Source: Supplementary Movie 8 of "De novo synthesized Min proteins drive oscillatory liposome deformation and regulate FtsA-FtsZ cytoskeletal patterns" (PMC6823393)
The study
The authors make the E. coli division-regulating proteins MinD and MinE from their genes with a cell-free expression system (PURE system), on flat supported membranes or inside cell-sized lipid vesicles (liposomes), and study how the proteins behave at the membrane. No living cells are filmed.

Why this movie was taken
It belongs to the part on liposome shape. The liposomes enclose the PURE system, minD and minE DNA, DnaK chaperone mix, extra ATP and 1 µM purified eGFP-MinC, which binds MinD and serves as the reporter of Min proteins. No osmotic stress was applied from outside. Magenta is the membrane dye Texas Red; green is eGFP-MinC. Liposomes are tethered to the chamber floor and imaged by confocal microscopy at 37 °C, at or near their equatorial plane. After an opening text card there is a single merged-colour view with several liposomes. Scale bar (white, top right) 10 µm. The frame interval and total duration are not stated, and no clock is visible in the frames supplied.

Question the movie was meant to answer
Where is the eGFP-MinC signal over time, what shape are the liposomes over time, and is there any relation between the two?

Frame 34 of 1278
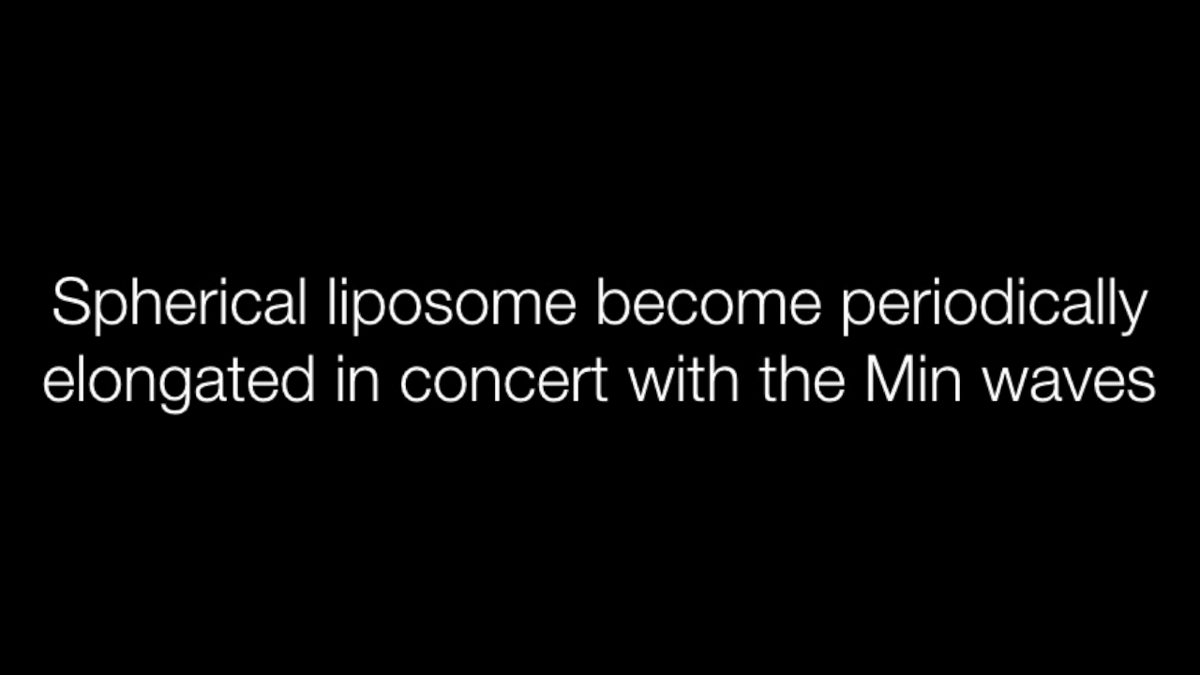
The system is a minimal version of the E. coli Min oscillator, running inside cell-sized liposomes. Encapsulated PURE system transcribes and translates minD and minE, with DnaK chaperones to aid folding and extra ATP as fuel. From other work, ATP-bound MinD dimerises and inserts its amphipathic helices into the inner leaflet, recruiting more MinD and also MinE. MinE then triggers ATP hydrolysis, and MinD falls back into the lumen until it exchanges nucleotide and can rebind. This cycle of cooperative binding and stimulated release lets the proteins form waves or pulses, and in the living cell it moves MinC from pole to pole, keeping FtsZ from assembling there. Here eGFP-MinC rides on MinD, so it reports where MinD sits rather than MinE directly, while Texas Red outlines the membrane.

The experiment asks whether that protein cycle also reshapes its own container. Bound MinD could plausibly alter membrane area, spontaneous curvature or tension, but a liposome can elongate only if it has spare area for its volume.

No liposome is visible yet, so the system's state is unknown. The opening card gives the authors' claim, periodic elongation in concert with Min waves, which the coming frames must support.

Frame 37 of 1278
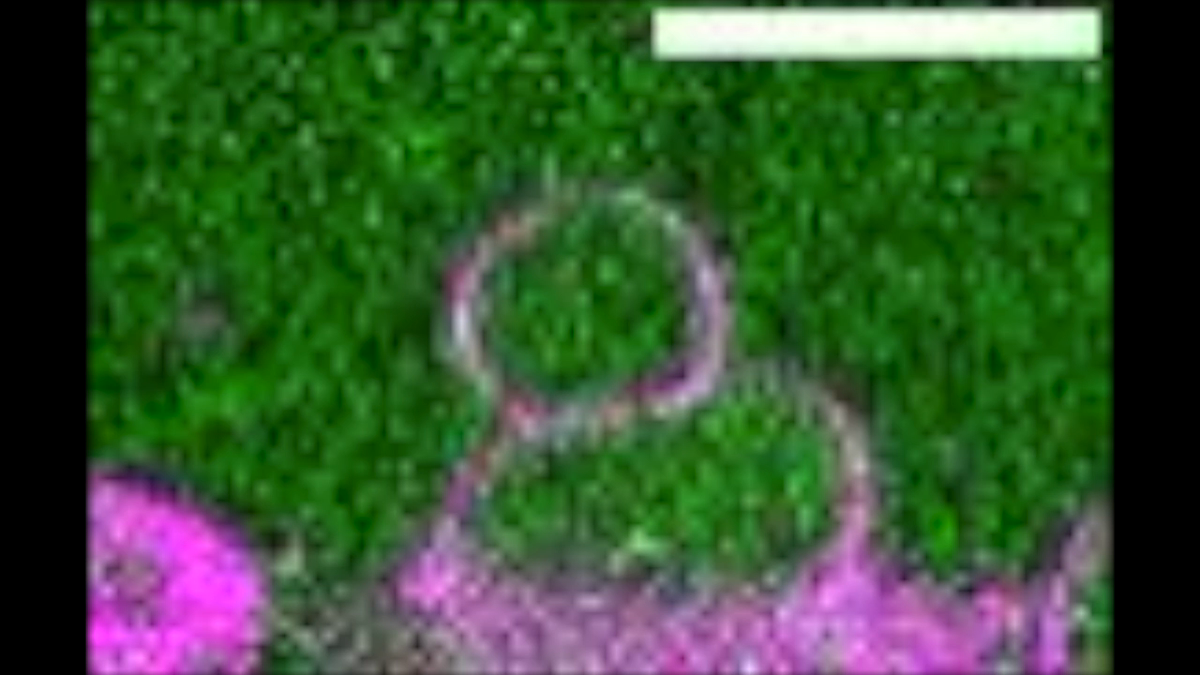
The liposomes come into view, and the smaller one, about 6 µm across, is close to spherical, the low-area shape from which elongation could be judged. It presses against a larger neighbour that is roughly dome-shaped between it and a lipid-rich mass below, so adhesion and crowding, not only Min proteins, may shape that vesicle.

In the round liposome, eGFP-MinC is spread through the lumen, at a level roughly 15% above the solution outside and close to that in the neighbour's lumen. Its Texas Red rim is pale in places, consistent with some MinC–MinD on the membrane, but no strong cap or uniform coat stands out. One image cannot separate a low-binding phase of the cycle from weak expression or an inactive vesicle.

The outside solution also carries diffuse signal, probably unencapsulated eGFP-MinC, so only the change at the rim relative to the lumen will be informative. The intensely Texas Red-filled bodies are probably multilamellar lipid or aggregates. No wave or deformation is shown yet.

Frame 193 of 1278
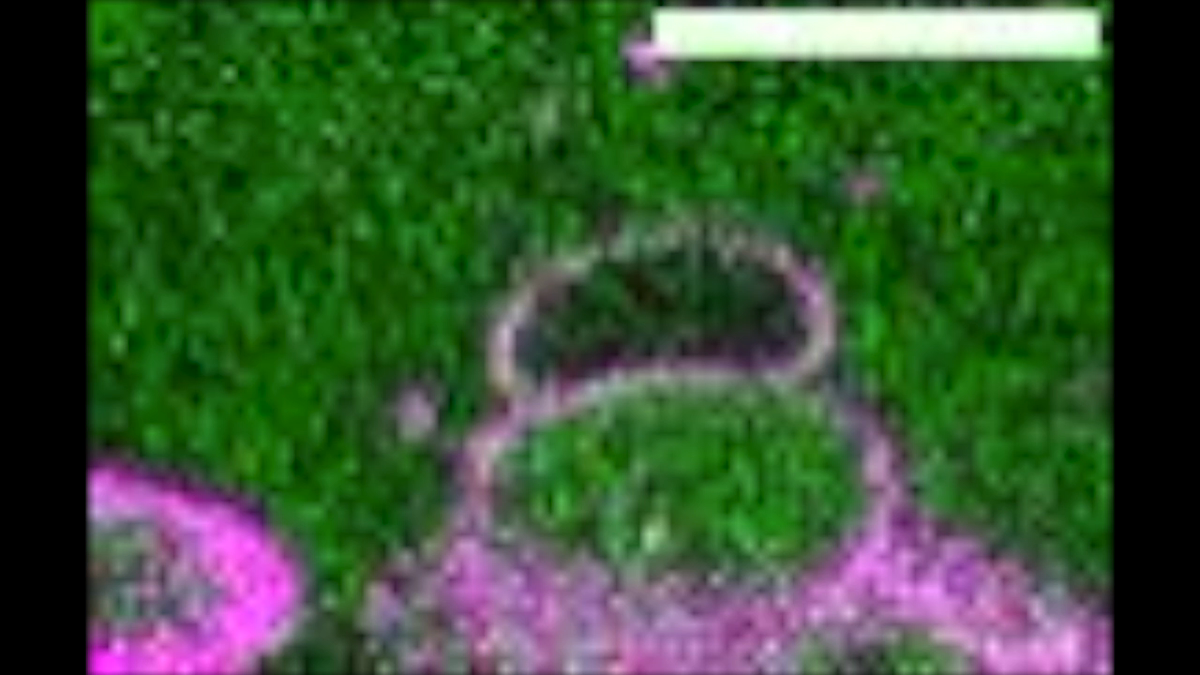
The smaller liposome runs an active Min cycle, and its shape changes in step. Twice its lumen loses about two thirds of its eGFP-MinC within an image or two while its rim becomes paler, as expected if MinD binds the inner leaflet cooperatively and takes MinC with it. Each time, the vesicle changes from round to a flattened, elongated cap about 7–8 µm long, spread over its neighbour. The lumen soon begins to refill, more slowly than it emptied, so its round, filled state at the start was a low-binding phase, not inactivity.

In the first cycle most of the lumen signal returns while the vesicle is still long, and only then does it round up quickly. The signal is now again partly back in an elongated vesicle, so rounding seems to follow MinE-driven release.

Bound MinD probably expands the inner leaflet or alters its curvature and tension, letting the membrane deform and adhere more widely. The neighbour changes shape too, but its lumen stays filled, so it is probably being deformed by the contact. Correlation alone does not prove that binding drives elongation.

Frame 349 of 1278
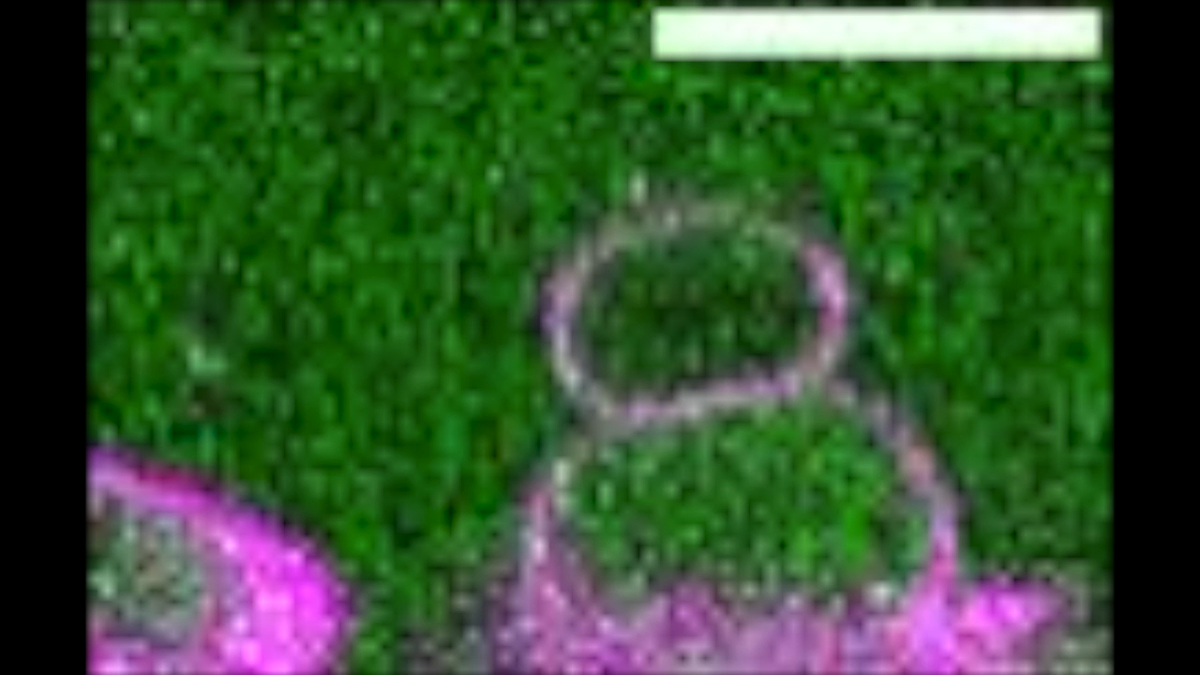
The Min cycle repeats in the smaller liposome, again in step with its shape. After release finishes, its lumen is filled with eGFP-MinC and the vesicle rounds to about 6 µm across. MinC–MinD then leaves the lumen, taking about 70% of its signal, the whole rim pales, and the vesicle flattens to about 7.5 by 3.5 µm. It refills gradually while still flat, then rounds up. Now the lumen is dimming again and the vesicle is only slightly flattened, probably an early binding phase.

Shape does not simply mirror the amount of bound protein: flattening keeps up with loading, but the vesicle stays long through most of the release and then rounds quickly. The pale rim appears around the whole vesicle within one image, with no lasting polar cap, favouring pulsed binding over pole-to-pole oscillation, though a fast wave could be missed. Because the cross-section shrinks by about a tenth on flattening, the vesicle probably spreads as a disc out of plane rather than becoming a rod, which would lose volume.

The neighbour's lumen stays filled while its contact surface bulges and flattens, supporting passive deformation.

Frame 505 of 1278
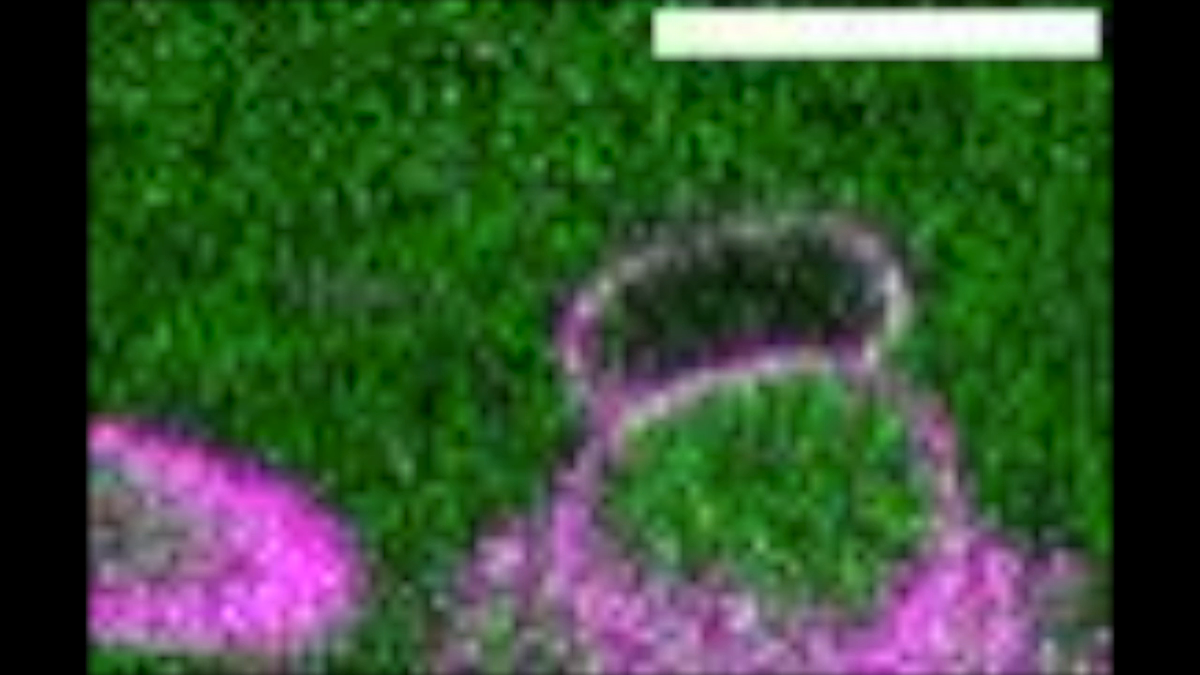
The smaller liposome's Min pulse goes through another full cycle, and shape keeps pace with binding. The dimming lumen went on to empty as the vesicle flattened, so the intermediate state was indeed early binding. Release then refilled the lumen and the vesicle rounded to about 6 µm. MinC–MinD has since rebound, and the vesicle is again a cap, about 7.7 by 3.3 µm. A trace of lumen signal may mark the start of release.

The contact zone hints at the mechanics. It is nearly flat when the small vesicle is round, but while Min is bound the neighbour rounds up and bulges into it. A shared wall curves away from the higher pressure, so binding probably lowers the small vesicle's tension and internal pressure, letting adhesion and its neighbour shape it. Independent changes in the neighbour could contribute, but its lumen stays filled, with no visible pulse of its own.

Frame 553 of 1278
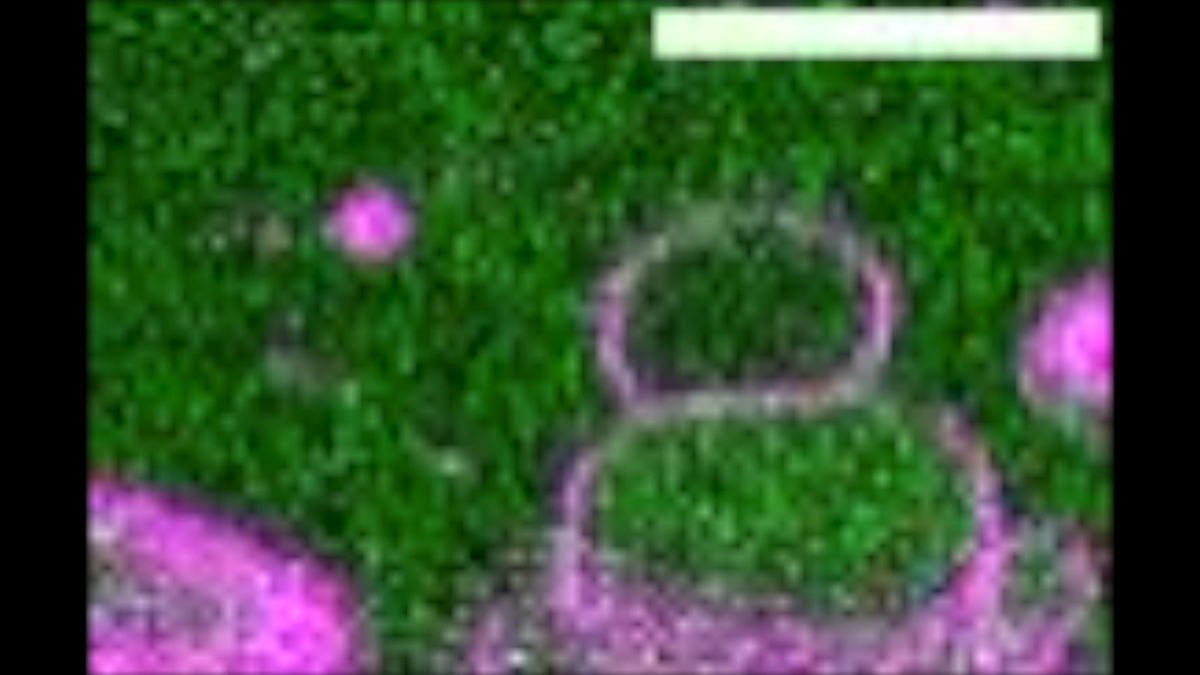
The smaller liposome completes another release phase and begins to rebind Min. The trace of lumen signal seen last time was indeed early release: eGFP-MinC kept returning to the lumen while the vesicle stayed flat, still about 7.4 by 4 µm when partly refilled. Only then did it round to about 6 µm, and it stayed round while the lumen was filled. Now MinC–MinD is leaving the lumen again and the vesicle has begun to flatten, to about 6.7 by 4.7 µm.

At similar lumen dimness, the vesicle looks flatter during release than during rebinding, as it did in the previous cycles. Rounding therefore trails release, perhaps because the membrane stays slack until most MinD has gone, or because contact with the neighbour must peel back.

When the small vesicle rounds, the shared wall flattens or bows slightly into the neighbour, which broadens with its lumen still filled. That supports tension and pressure recovering in the small vesicle as MinD detaches, with the neighbour yielding passively.

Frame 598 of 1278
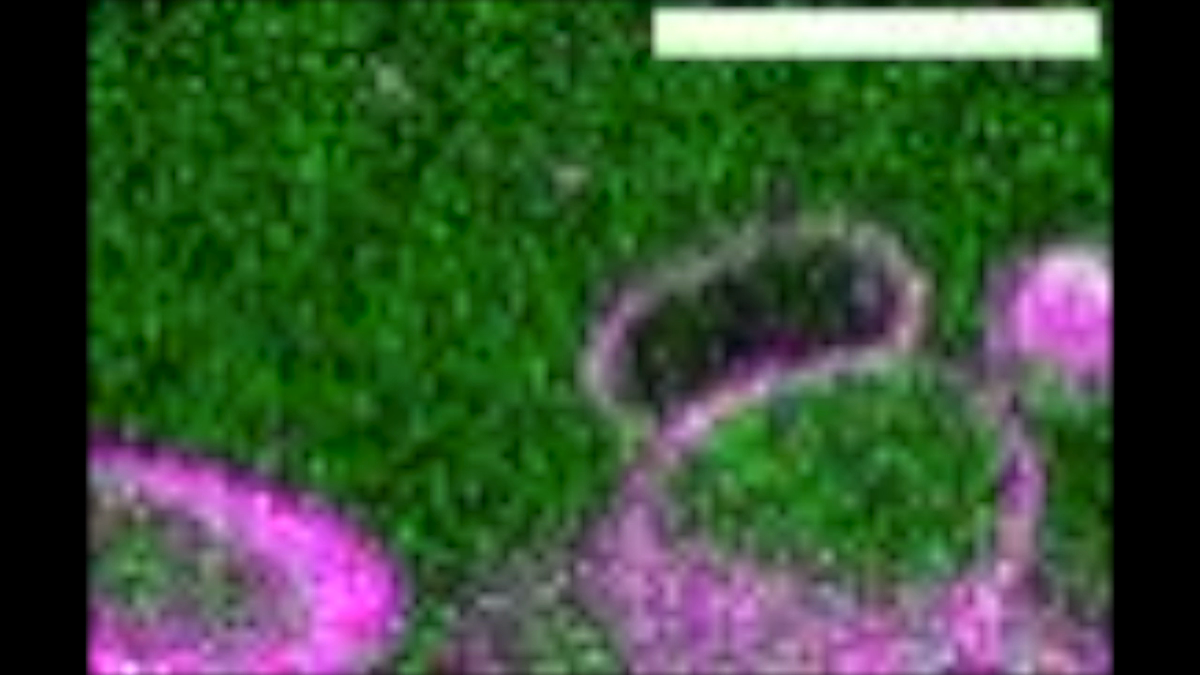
The smaller liposome finishes rebinding quickly, then stays elongated while release begins slowly. MinC–MinD clears from the lumen soon after the partly dim start, and by then the vesicle is already a flattened cap, so any lag of shape behind binding is too short to resolve here. Fast loading is what cooperative MinD recruitment would produce. The rim is palest just after loading, all round, with no polar cap.

While bound, the vesicle keeps deforming: it tilts along its neighbour and reaches about 8 by 3.3 µm, with part of its free outer face flat or slightly dented. A tense membrane would bulge outward there, so this strengthens the case for slack membrane and low internal pressure. The neighbour, still filled, bulges into it again.

A faint lumen signal is now returning, about a tenth of the neighbour's level above its minimum, and the rim has lost some eGFP-MinC. This is probably early MinE-driven release, yet the vesicle remains elongated, which fits rounding lagging release.

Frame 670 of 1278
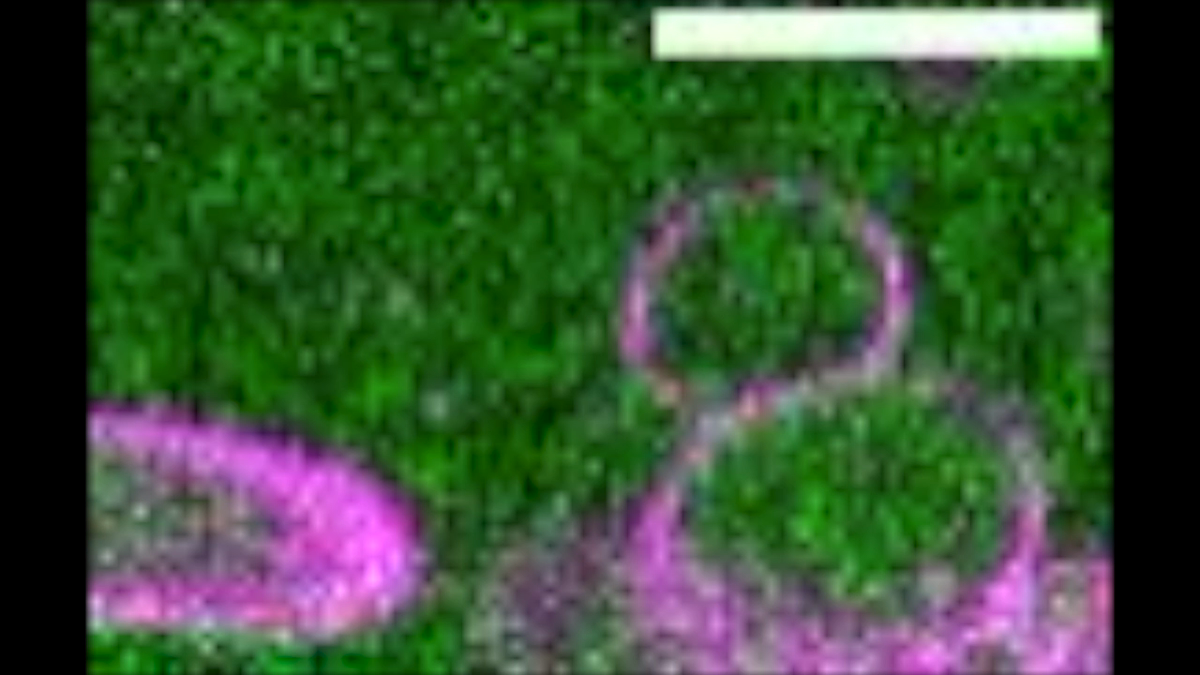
The smaller liposome goes through another Min release and again loses its elongated shape. The faint lumen signal seen last time keeps growing, so release is already under way: eGFP-MinC returns as a slow, steady ramp while the vesicle is still long and flat. As the lumen fills further, the vesicle becomes shorter and taller, then round except at the contact, about 6.3 µm wide. The rim loses its pale coat and shows mostly Texas Red, as expected once MinE-stimulated hydrolysis frees MinD. The change of shape is much more abrupt than the refilling, which suggests that the membrane regains tension only after much of the MinD has left.

The shared wall is less obedient. With the small vesicle round and filled, it first bows into the neighbour, then slightly back toward the small vesicle as the neighbour rounds up. The neighbour's lumen stays filled, so its own mechanics or drift probably contribute, and wall curvature is not a pure gauge of the small vesicle's pressure.

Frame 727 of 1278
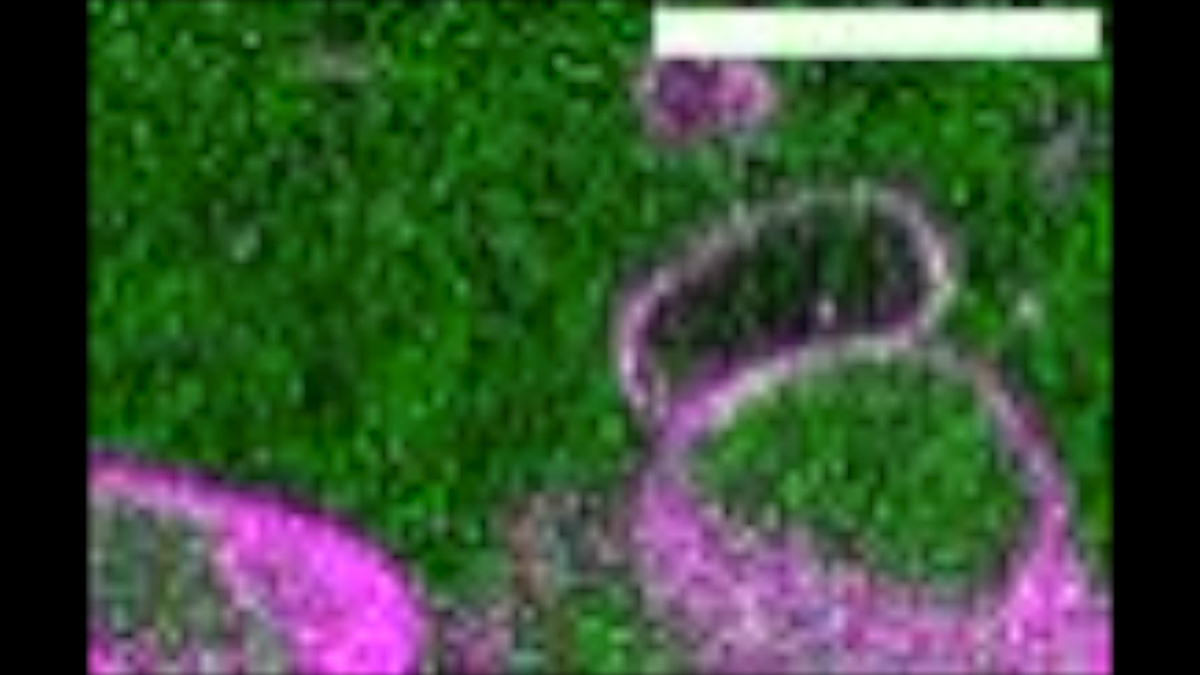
The smaller liposome loads Min onto its membrane quickly, stays elongated, and is beginning slow release by the end of the interval. eGFP-MinC has almost reached its lumen minimum while the vesicle is still a plump, tilted oval of about 7 by 4 µm. It then flattens further, to about 8 by 3.5 µm, with the pale rim continuous and without a polar cap. Most of the flattening keeps pace with binding, but the last stretching trails it by an image or two. Membrane relaxation, fluid drag or spreading of the contact could cause this.

Lumen signal then creeps up from about a third to a half of the neighbour's level although the vesicle stays long, so MinE-stimulated detachment has probably started without yet changing the shape.

The shared wall is nearly straight just after loading, then arches into the small vesicle, whose ends curve down around the neighbour into a bean shape. This fits a slack membrane moulding itself to a firmer partner, though the neighbour may also change independently. Its lumen remains filled, and the lipid-rich body nearby shows no clear pulse, so imaging-wide fading cannot explain the darkened lumen.

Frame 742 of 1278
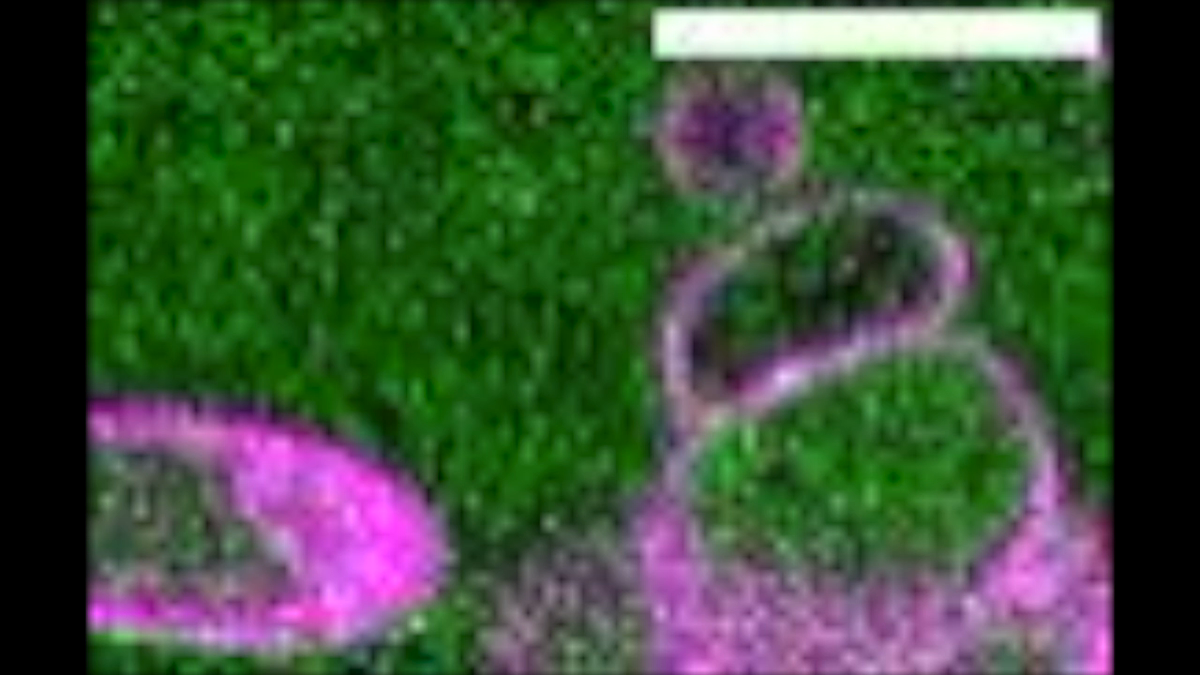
The smaller liposome is releasing Min while still elongated. Its lumen remains darker than its neighbour's, and the rim stays pale all round, so much MinC–MinD is still on the membrane. But the eGFP-MinC signal in mid-lumen continues the slow climb that began earlier, to nearly 60% of the neighbour's level, as sustained MinE-stimulated detachment would produce.

The vesicle is slightly more compact, about 7.3 by 3.6 µm, and its bean-like bend has eased as the shared wall straightened. That could be the first recovery of tension, with rounding again trailing release. However, the neighbour also shifts and reshapes while its lumen stays filled, and a small lipid-rich vesicle drifts close to the outer face, so contact mechanics could account for so modest a change.

